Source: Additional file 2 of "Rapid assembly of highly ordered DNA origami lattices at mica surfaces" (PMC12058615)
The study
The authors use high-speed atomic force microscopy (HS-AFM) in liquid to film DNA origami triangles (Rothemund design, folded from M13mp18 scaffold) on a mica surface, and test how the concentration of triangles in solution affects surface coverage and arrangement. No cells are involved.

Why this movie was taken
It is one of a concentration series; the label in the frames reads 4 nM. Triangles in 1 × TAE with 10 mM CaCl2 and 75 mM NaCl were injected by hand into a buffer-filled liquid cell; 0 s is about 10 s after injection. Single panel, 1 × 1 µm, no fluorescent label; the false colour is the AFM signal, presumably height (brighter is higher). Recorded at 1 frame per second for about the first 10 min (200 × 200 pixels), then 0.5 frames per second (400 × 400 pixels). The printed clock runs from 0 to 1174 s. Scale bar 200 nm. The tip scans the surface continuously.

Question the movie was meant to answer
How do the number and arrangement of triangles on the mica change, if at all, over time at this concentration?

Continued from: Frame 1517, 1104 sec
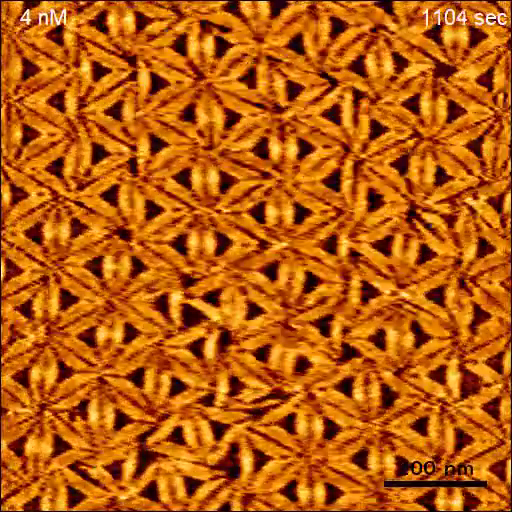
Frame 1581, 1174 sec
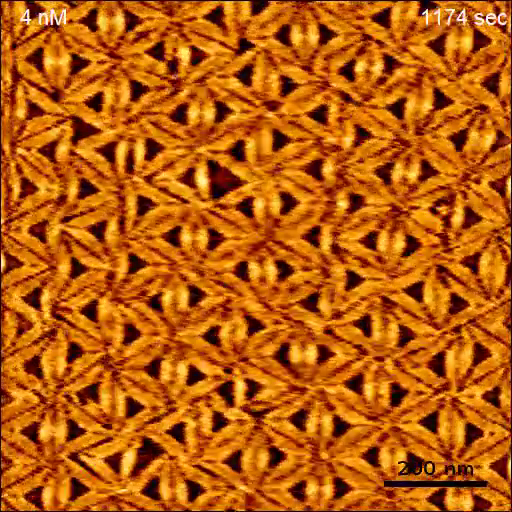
The triangles end in a packed but still dynamic lattice: the count stays near 110, within counting error, while defects heal in one place and open in another. The misfit band below the centre is still ragged, with irregular holes, at 1154 s, but by 1164 s much of it has resolved into whole triangles facing across narrow gaps. On the left, an opening near the upper border area at about 1144 s soon closes, and another lies there at 1158 s. Within about 4 s it narrows, and a nearly triangle-sized opening appears roughly 250 nm further in, above and left of the centre, where it remains at 1174 s. The triangles between probably shifted and passed the free space along, though a triangle could instead have detached at the new site.

An edge-facing pair on the right recurs in every view, levelling its offset early, as caging would predict. Recovery below the centre shows that the earlier loss of register was partly reversible.

At 4 nM, then, adsorption fills the mica within roughly eight minutes, and crowding orders triangles probably held loosely enough by Ca²⁺ to keep rearranging. The tip's contribution is untested, but the triangles' alignment with the scan suggests it is not negligible.

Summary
DNA origami triangles are held on mica by Ca²⁺ bridging their phosphates to the surface, while Na⁺ probably loosens that hold. At 0 s, 25–30 triangles lie apart without a lattice, but most already share an orientation, one edge across the fast-scan direction. They slide and turn between scans, forming corner chains, diamonds and rosettes that mostly dissolve within seconds to tens of seconds. The count reaches about 45 by 188 s, pauses, then climbs to about 50 by 262 s, 65 by 289 s, 95–100 by 401 s and 105–115 by 478 s. Local patches appear around 357–371 s, begin joining by 401 s and form a near-continuous lattice by 478 s, with alternating orientations and about six corners around shared points. Crowding probably creates this positional order: arm repulsion spaces the triangles and neighbours cage them. Coverage then stays near 110. Gaps close and register improves until about 920 s, but misfit spreads around 956–1104 s and partly heals by 1164 s. The lattice remains dynamic, with a triangle-sized opening at 1174 s.

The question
At 4 nM, the number of triangles roughly quadruples, then plateaus, and their arrangement changes from scattered to a dense, imperfect lattice. The 0, 262, 310 and 478 s frames show filling and the emergence of order; 478 and 1174 s show nearly equal coverage with continuing rearrangement. The movie answers the descriptive question clearly. It answers the cause only partly: order rises with coverage, but adsorption, sliding and the tip act together. Counts carry an error of about 10% in crowded frames, few arrivals can be distinguished from sliding in, and members can swap between views. The companion 6, 8 and 12 nM movies are nearly closed by 223 s, against about 480 s here, and 6 nM plateaus at a similar density, so concentration mainly changes how soon the surface fills; one field per concentration cannot make this firm.

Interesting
1. Net uptake comes in bursts, although simple site-filling should slow it steadily: no clear gain from 188 to 240 s, about 25 triangles per minute from 262 to 289 s, a pause to 337 s, then a similar climb to 401 s. At about 260 and 287 s whole groups appear within two seconds without a jump of the scan area. Landing of joined groups, lateral inflow or delayed mixing could explain this. The bursts are fairly certain, their cause not. Test: controlled flow, replicates and counts in neighbouring areas left unscanned until the end.

2. The triangles share an orientation before they crowd: from 0 to 165 s about 85% of the clear ones have an edge within 12° of perpendicular to the scan lines, where random turning would give 40%. All five concentrations show nearly the same axis, which points to the tip rather than the mica crystal, unless every sample was mounted alike. It also explains why corner-joined pairs so often have edges in line, so no angle-selective bond is needed. I am confident in the alignment, less in its cause. Test: rotate the scan direction, or image areas scanned only once.

3. Order is lost and partly regained at nearly constant coverage (956–1164 s), so a local defect may uncage its neighbours, and free space seems to pass from site to site. The loss is clear; its trigger is not, and a gain of a few per cent in triangles cannot be excluded. Test: vary tip force and scan interval, vary Na⁺, and remove free triangles after filling.

